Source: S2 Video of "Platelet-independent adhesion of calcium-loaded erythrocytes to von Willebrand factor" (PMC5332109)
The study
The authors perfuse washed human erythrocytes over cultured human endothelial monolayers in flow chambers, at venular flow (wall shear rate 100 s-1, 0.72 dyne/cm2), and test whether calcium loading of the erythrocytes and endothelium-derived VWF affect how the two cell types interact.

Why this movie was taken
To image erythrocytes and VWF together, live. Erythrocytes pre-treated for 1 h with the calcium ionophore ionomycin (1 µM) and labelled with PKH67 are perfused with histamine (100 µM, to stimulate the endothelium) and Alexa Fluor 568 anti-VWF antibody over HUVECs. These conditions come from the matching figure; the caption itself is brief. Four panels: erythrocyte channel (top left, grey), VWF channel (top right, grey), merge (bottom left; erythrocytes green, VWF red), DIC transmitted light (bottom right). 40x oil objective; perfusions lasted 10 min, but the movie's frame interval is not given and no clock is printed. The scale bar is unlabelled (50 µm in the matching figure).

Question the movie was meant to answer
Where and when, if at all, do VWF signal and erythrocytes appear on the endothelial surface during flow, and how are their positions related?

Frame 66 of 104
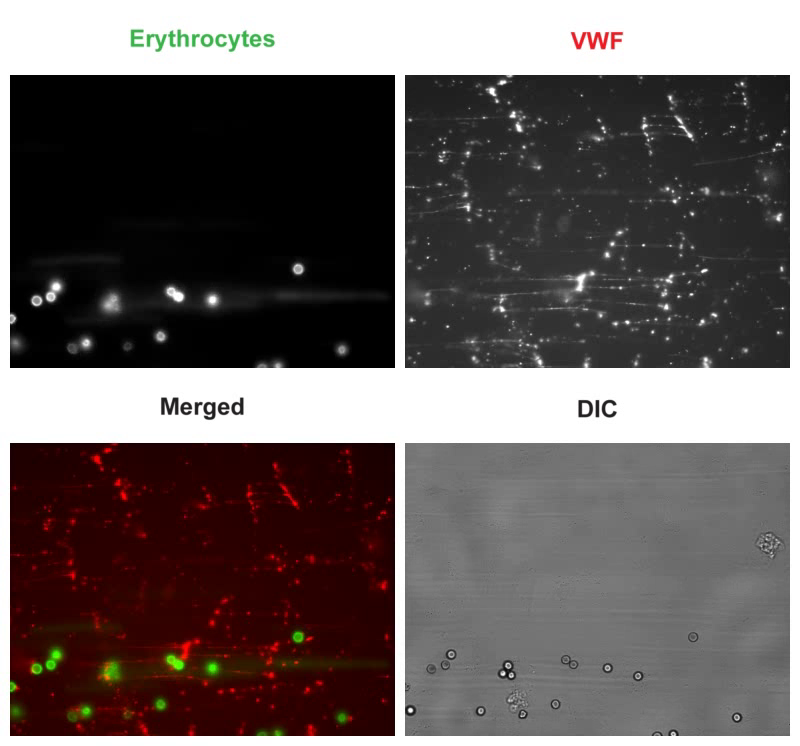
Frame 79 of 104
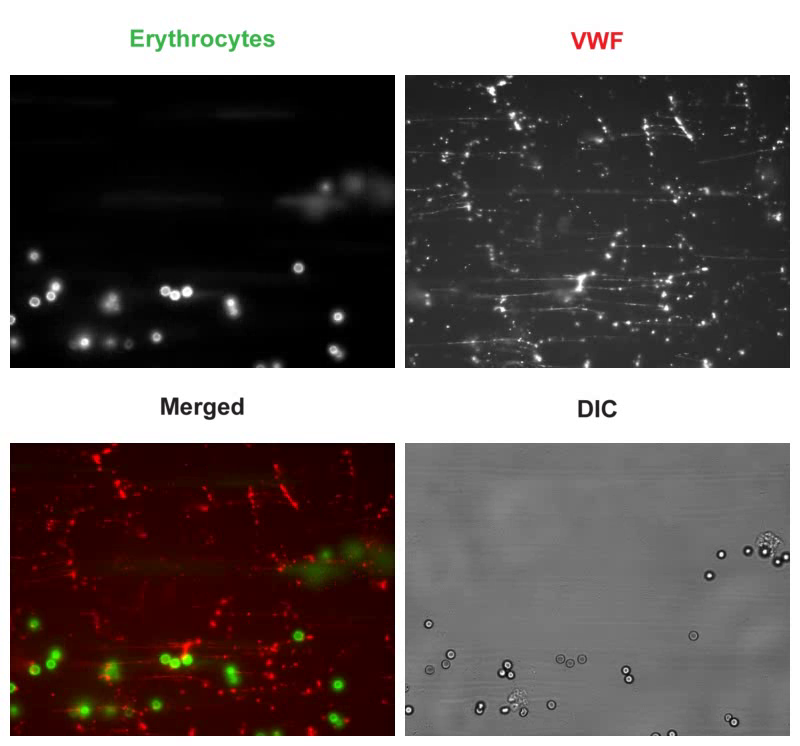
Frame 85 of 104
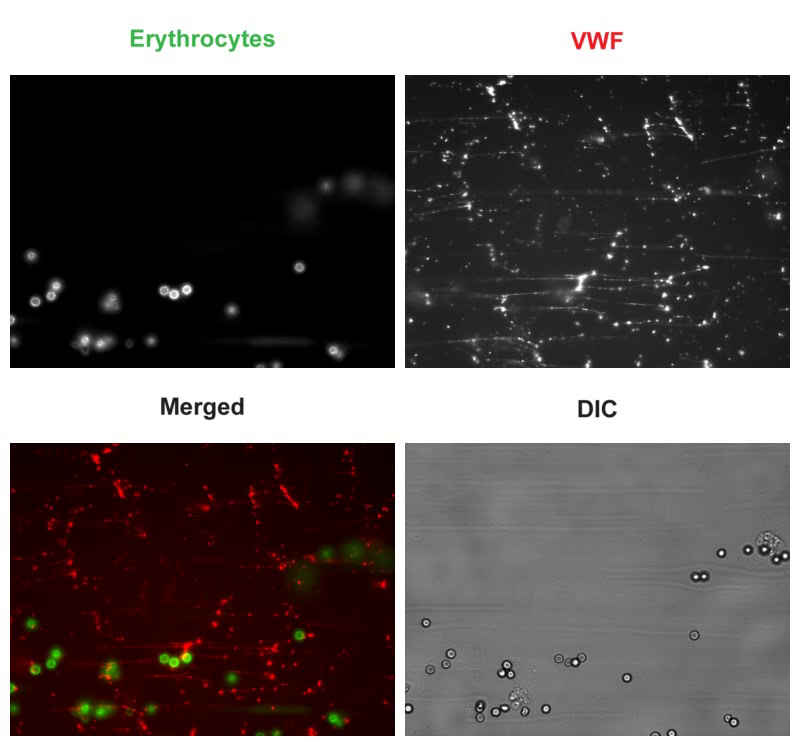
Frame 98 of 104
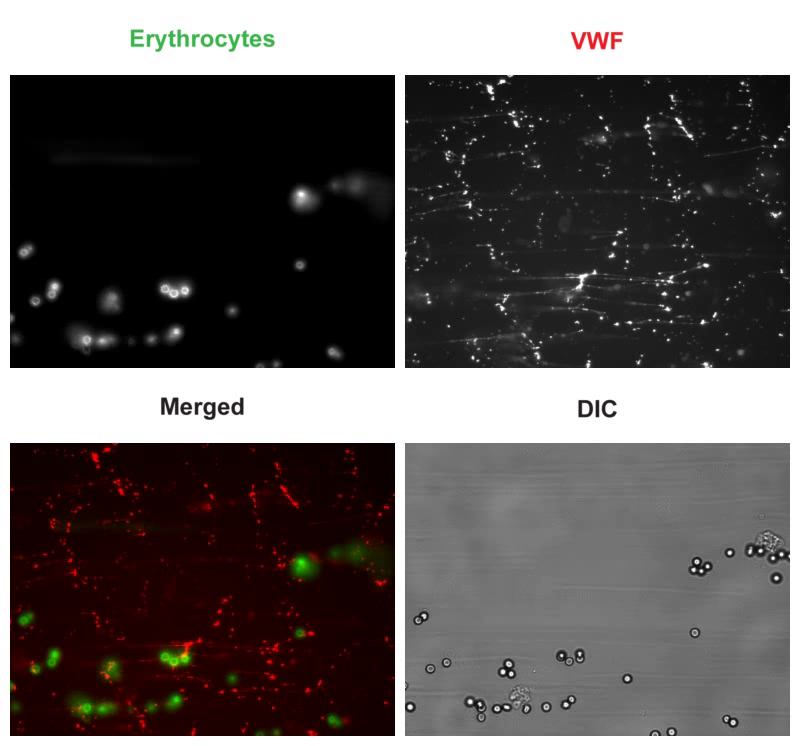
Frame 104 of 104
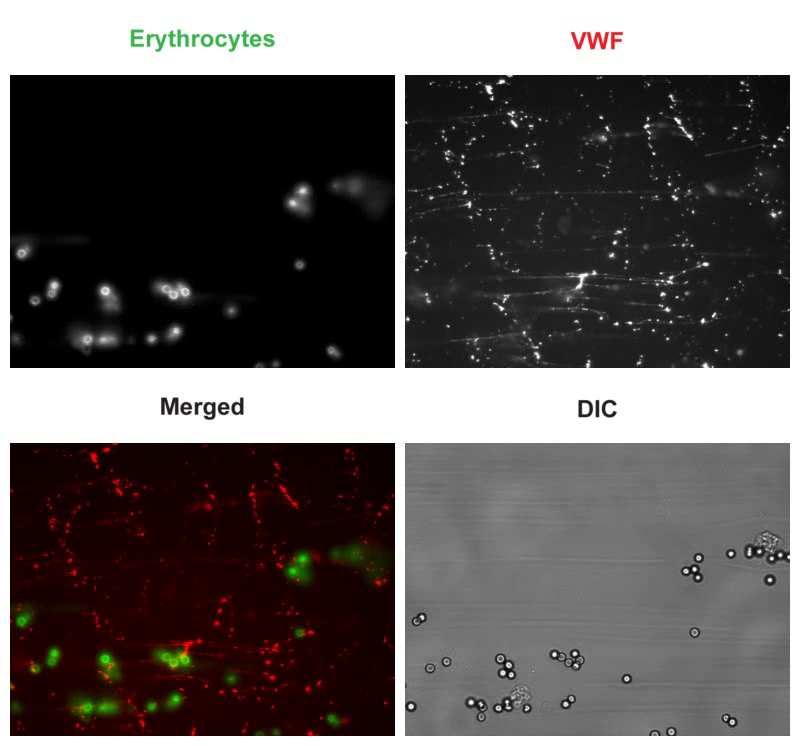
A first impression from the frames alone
Adherent erythrocytes abruptly lose DIC contrast while PKH67 stays in place and brightens. Seen (per-frame notes): DIC contrast collapses to a faint ring in about one frame step, while the PKH67 outline keeps its place and rises, by about half in the second case; neighbours keep their contrast. Known: haemoglobin provides much of an erythrocyte's refractive contrast and absorbs strongly in the blue, so its loss should lower contrast and unmask the dye. Inference: lysis of cells while attached, leaving ghosts that stay bound. The background speaks only of adhesion. In-place lysis would put free haemoglobin next to endothelium and show that adhesion survives loss of cell content. Whether adhesion promotes lysis or ionomycin alone does is open.

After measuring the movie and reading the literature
Two held red cells empty; their membranes stay
In one movie, 2 of roughly two dozen calcium-loaded red cells held on endothelium under flow suddenly lose almost all transmitted-light contrast, as if emptied of haemoglobin, while their dye-labelled membranes stay in place and brighten; whether fluorescence light, the dye or the ionophore causes this is untested.

Calcium-loaded red cells caught on stimulated endothelium are expected to stay or to let go. Two of roughly two dozen held cells in this movie do neither. One (A) keeps strong transmitted-light contrast until frame 86, then drops from about 160 grey levels peak-to-peak to 59, 31 and finally 8. The other (B) goes from 44.5 at frame 101 to 7.6 and then 4.5, near the background of 1-2. A faint ring of about the same size sits for a moment where the dark ring was. The PKH67-labelled membrane does not leave: it stays within about a pixel and brightens relative to other held cells by about 20% in A and 55% in B. A's ghost is still there at the last frame; B is followed for only three frames. No neighbour collapses, and frames are not spliced.

The best reading is lysis in place: an emptied cell loses refractility and absorbance, and its membrane dye is no longer shaded by haemoglobin. Haemoglobin was not imaged, so this is inferred. Some details are less tidy. A's dye rises one frame after its contrast falls and then looks slightly blurred, B's contrast slips a little before the collapse, and focus drifts slowly. Refocusing still fits poorly: in-focus cells keep a crisp ring, and neither cell recovers. A third cell fades slowly with dimming dye and is not counted.

The cause is untested. There is no control without dye or without blue light at this magnification. The nearest substitute, the unlabelled transmitted-light movie, has 131 vanishing track ends, and the highest-residual ones inspected left no ghost. That leans towards light and dye contributing, but faint ghosts could be missed there and the preparations differ. Against light, several cells survive longer exposure. I rank light or dye, ionophore damage, and mechanical holding about 0.6, 0.3 and 0.1. Whether VWF holds these two ghosts was not measured.

The paper does not report lysis in the text read. Its Fig 4A inset shows a bright membrane ring with only a pale disc in DIC, probably an attached ghost, unremarked. The nearest paper shows that pre-formed ghosts from sickle patients stick to activated endothelium under flow, recognised by the same dye-without-brightfield sign; loss of refractility during lysis is known from free electroporated cells. What is left as new is the transition itself, in two held cells. Counting held cells by transmitted light alone would score such an event as detachment. The deciding experiment is the same perfusion with and without PKH67 and blue illumination, measuring effluent haemoglobin.

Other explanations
Refocus or vertical movement, about 0.04: for it, A's PKH blurs a little after 88, focus drifts slowly, and in-focus cells have lower DIC contrast (SD about 23-28 against 50-70). Against it, those cells keep a crisp ring, A and B fall to nearly nothing in 1-2 frames and do not recover by frame 104, and A's PKH image is unchanged in the frame where DIC first falls. 
Detachment with dye left behind, about 0.02: the whole PKH outline stays and brightens, and a faint DIC ring of the same size is seen. 
Frame, compression or channel-timing artefact, about 0.01: one cell changes each time, for 17 frames (A) and 3 (B). A's one-frame lag fits sequential channels or gradual emptying. 
Another cell arriving on top, about 0.01: no second DIC cell at either place.

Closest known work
Nearest, PMC12669952 (opened by passages): ghosts circulating in sickle cell patients adhere to TNF-alpha-activated HMEC-1 in a flow assay, identified as CFSE-positive but absent in brightfield. Same: ghosts attached to endothelium and the same optical criterion. Differs: ghosts were formed beforehand and added; in the passages read no cell turns into a ghost in place. What is left as new: the transition itself, seen in 2 held, ionophore-treated normal cells. 
PMC10097772 (opened by passages): video of single red cells losing refractility and becoming ghosts after electroporation. Same: optical signature. Differs: free cells that move by a haemoglobin jet; no adhesion, flow or endothelium. 
PMC10969559 (opened by passages): haemin-induced sphering then lysis to ghosts in a dish. 
PMC6053440 (opened by passages): stressed erythrocytes bind VWF strings; no passage on lysis of held cells among the hits. 
PMC3577872 and PMC4364016 (not opened, openings only): eryptosis and adhesion to the vessel wall.

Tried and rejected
A 6-px-disc DIC measure for A was contaminated by the touching neighbour; replaced by a window that excludes it. A's raw PKH rise partly reflects a rise in other cells, so ratios are used. Two persistent faint DIC rings near x236,y267 and x356,y70 had no PKH and are not counted. Candidate C not counted (dims, low contrast from arrival). Most track ends with persistent PKH were merges or drift. In S1 the largest residuals after vanishing were moving or smeared cells. One S1 run gave no output and is not used. No per-time lysis rate: frame intervals are not given.

